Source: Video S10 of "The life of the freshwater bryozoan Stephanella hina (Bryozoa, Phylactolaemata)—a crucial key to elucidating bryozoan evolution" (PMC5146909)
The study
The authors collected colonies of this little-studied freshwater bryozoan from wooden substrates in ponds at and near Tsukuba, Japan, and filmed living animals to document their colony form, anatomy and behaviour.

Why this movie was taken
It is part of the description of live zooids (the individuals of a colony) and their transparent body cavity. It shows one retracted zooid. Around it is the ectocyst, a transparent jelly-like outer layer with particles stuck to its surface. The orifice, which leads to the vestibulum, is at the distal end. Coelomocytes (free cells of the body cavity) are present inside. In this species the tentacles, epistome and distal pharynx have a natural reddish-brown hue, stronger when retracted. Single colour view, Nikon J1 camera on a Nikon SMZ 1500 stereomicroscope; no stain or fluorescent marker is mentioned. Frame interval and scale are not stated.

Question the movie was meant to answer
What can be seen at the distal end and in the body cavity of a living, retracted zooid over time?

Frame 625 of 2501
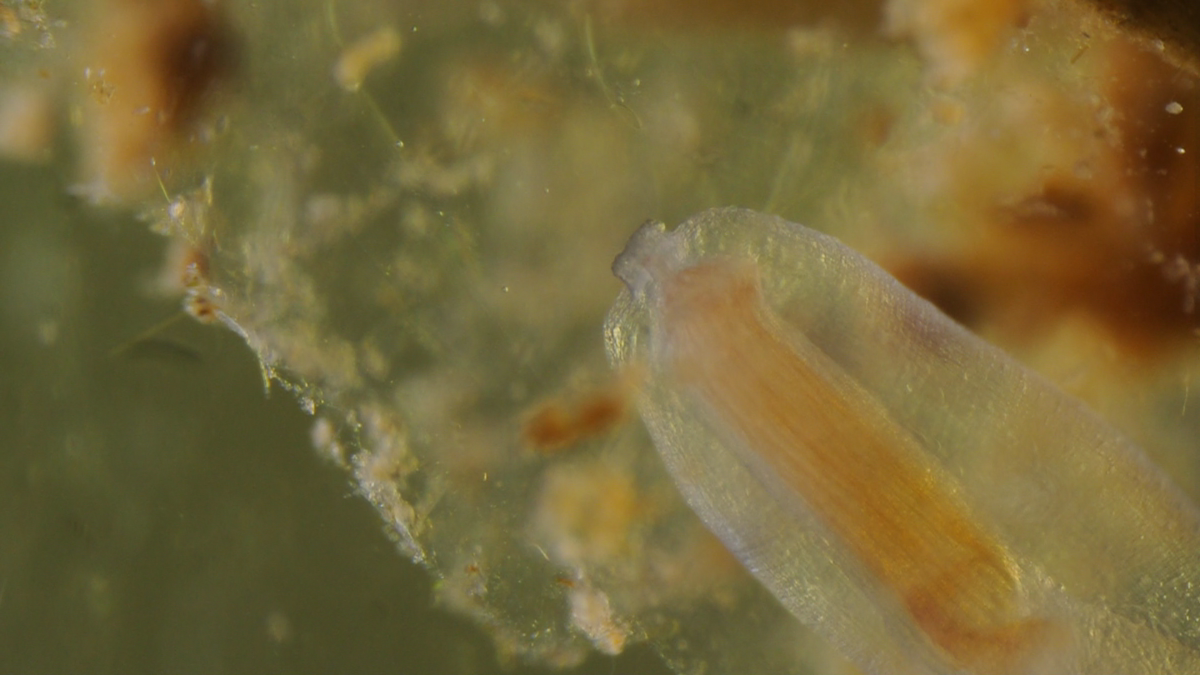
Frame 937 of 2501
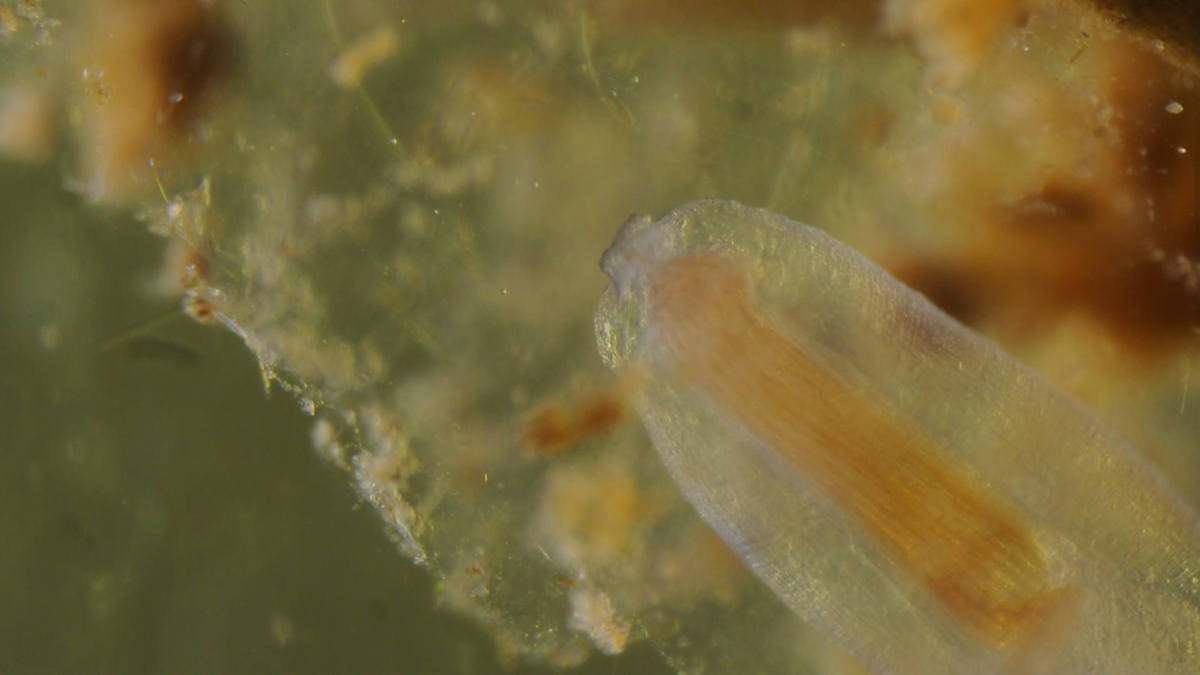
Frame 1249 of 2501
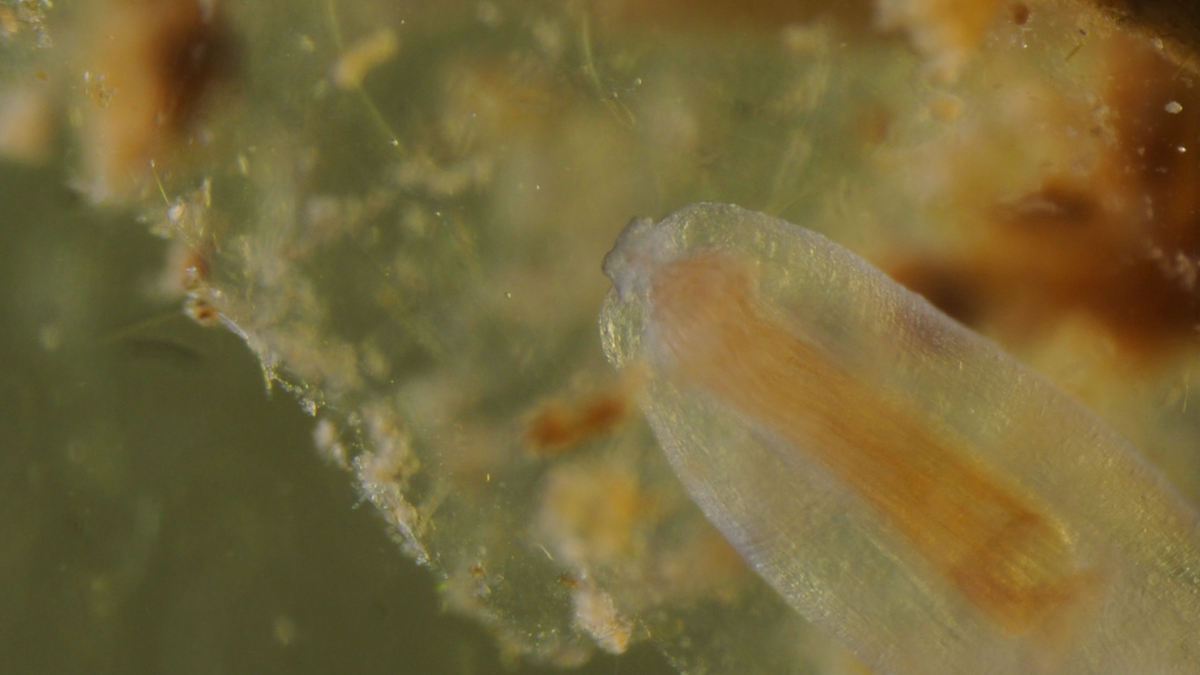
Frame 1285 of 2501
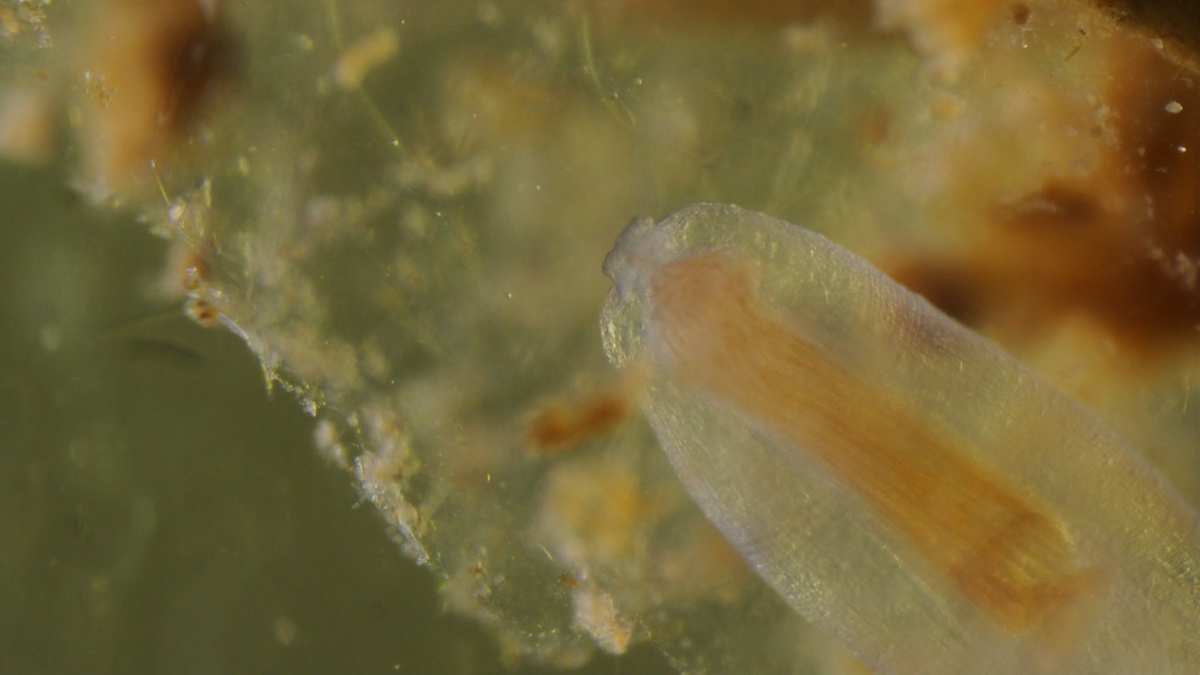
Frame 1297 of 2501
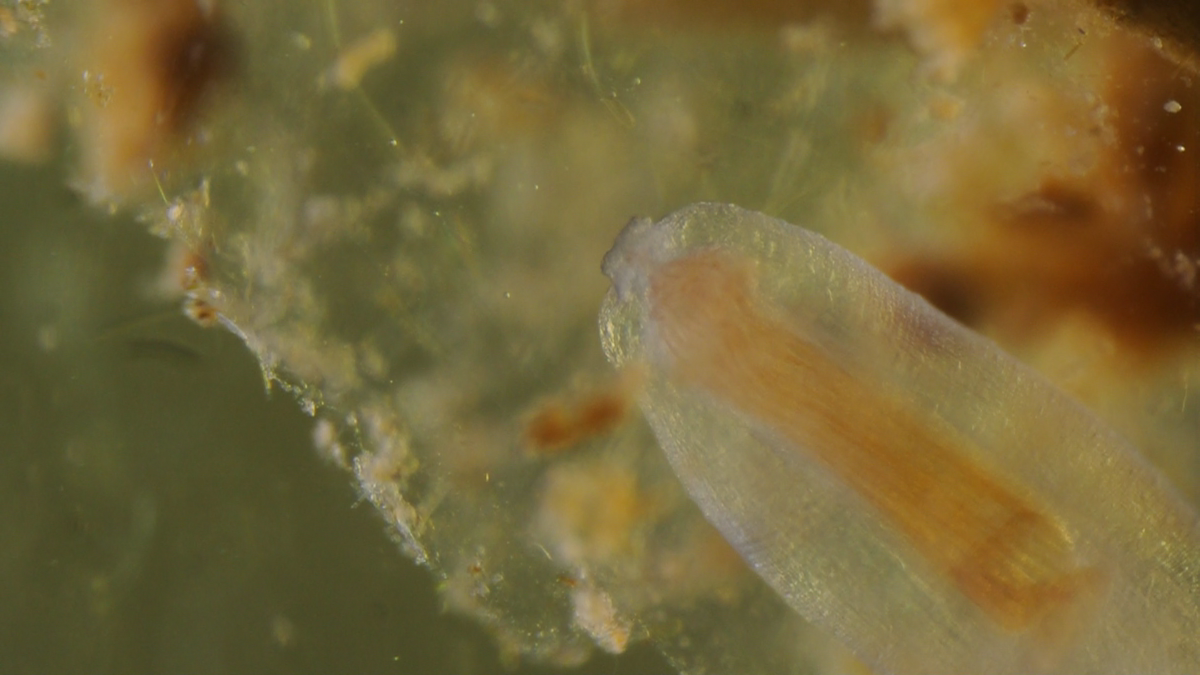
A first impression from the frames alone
Retracted polypide pivots in one direction, in two slow episodes separated by a rest. Seen: the base of the bundle swings across the body cavity away from the flecked-lobe side from about frame 500 to 1249. It rests until about 1500, then swings further the same way until about 2011. The tips stay behind the neck, and the movement is cumulative with no return seen. The whole-specimen turn of about 2 degrees at the poke is too small and too abrupt to account for it. Striped tissue beyond the dark band at the base becomes more exposed, so rotation about the long axis may be involved. Established: retractor muscles mainly pull the polypide along its axis, in or out. Inference: unequal tone in the retractors, gut filling or peristalsis, or redistribution of coelomic fluid could steer a withdrawn polypide sideways without everting it. That would mean retraction is not a locked rest position.

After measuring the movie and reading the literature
Withdrawn tentacles slowly fold behind a closed opening
In the one withdrawn freshwater bryozoan filmed, the base of the tentacle bundle drifts sideways by about 20 degrees while the tips stay at the closed opening and the bundle folds into a knob near them, which looks more like buckling than steering, though neither cause was tested.

What cannot be tested comes first. This is one zooid, seen from one side, disturbed once, with no time scale and no view of muscles or gut. None of five other movies opened repeats the event or is a fair control. The cause is therefore inferred.

What is seen: the orange tentacle bundle lies obliquely inside the transparent body wall. Its shaft angle is flat at about 48 degrees until frame 500, falls to about 37 by frame 1300 and to about 28 by the end, always the same way. The background barely moves in either episode, so stage drift is not the reason. The pause between episodes is a decaying tail rather than a stop, and a tool poke falls inside it; speed rises about 110-130 frames later, so the second episode may be a response.

The bundle does not turn as a rigid rod. Its distal part swells from about 74 to 121 px, its length falls from 519 to 482 px after frame 1200, and a knee appears, beyond which the stripes run across the shaft. In the second episode the base moves about 21 px toward the orifice. I infer that the tentacles fold behind an opening that stays shut. The paper says protrusion needs body-wall contraction together with relaxation of both retractor and apertural muscles; release without opening would give this.

Before the swing, a particle jet leaves the orifice region in frames about 51-246, the lower-left wall moves inward by about 25 px after drift correction and the orifice begins to pout. The paper reports the expulsion; a causal link is untested.

Against my reading: the first episode is almost purely sideways, about 43 px against 3 px axial, and the mask lengthens in it. That leaves unequal retractor pull as a serious rival. Three patches on the lower-left face move 5-18 px sideways with the base in that episode, so some roll or tilt is not excluded, although they move the opposite way in the second. Stripes mostly travel with the bundle edges but differ by up to 18 px: large rotation about the long axis is not supported, modest rotation is open.

Video S4 shows about 2 degrees of change in 126 frames and then protrusion with straight tentacles; this neither repeats nor refutes the swing.

In the parts of the source paper I read, the swing and fold are not mentioned, and four searches found no report. For this zooid, withdrawal is not a fixed posture; steering is not shown. The mechanics are known, so the case is a modest curiosity.

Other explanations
1. Unequal retractor tone or gut movement steers the base (first reader; about 20%). For: phase 1 is nearly pure sideways motion; retractors are paired. Against: does not itself predict the knob at the tips; no muscle seen shortening. Untested.
2. Roll or tilt of the whole zooid or of the polypide in depth (about 12%). For: lower-left face patches moved 5-18 px sideways with the base in phase 1; striped tissue at the base becomes more exposed; stripe mismatches up to 18 px. Against: those patches moved less than half as far, and moved the opposite way in phase 2. Upper-edge patches are insensitive to roll. Side view needed.
3. Fluid redistribution after volume loss (about 10%). For: particle jet at the orifice in frames about 51-246; lower-left wall about 25 px inward over 1-601 after subtracting about 18 px background drift. Against: most of the swing comes later. May act with the leading explanation.
4. Drift, splice or focus (about 3%). Against: no repeated frames and stable background apart from the poke.
Whether the poke caused episode two (faster about 110-130 frames later) is one event and cannot be tested.

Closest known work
Nearest, opened: PMC5146909 (source): same zooid and movie; reports the expulsion and the muscle basis of protrusion; does not mention, in the parts read, the swing or fold. PMC7317743 (passages opened): phylactolaemate protrusion by body-wall contraction and hydrostatic pressure, vestibular pore for coelomocyte release; same mechanics, no sideways motion or folding of a withdrawn polypide in those passages. PMC7654017 (passages opened): S. hina sphincter, duplicature bands, dilatators, sectioned retracted tentacles; static anatomy. PMC5688826 (passages opened): paired retractors, sheath, sphincter; static. Seen in search lists only: PMC10952699, PMC9580149, PMC4603689. Left as new: the time course of a sideways swing with folding in one retracted zooid. Four searches found no report; older monographs are not covered.

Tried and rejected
Phase correlation failed on an unsupported argument, replaced by plain cross-correlation. Particle counting beside the orifice is too noisy for a rate; only the jet in the range images is used. The 'nearwall' patch was dropped as lying outside the zooid. The inward wall movement before the swing was cut from about 40 to about 25 px after subtracting background drift. Frame rate could not be fixed from S2's 30 s retraction because the frame jumps are ambiguous, so no seconds are given. S4 as a negative control was dropped as not decisive.

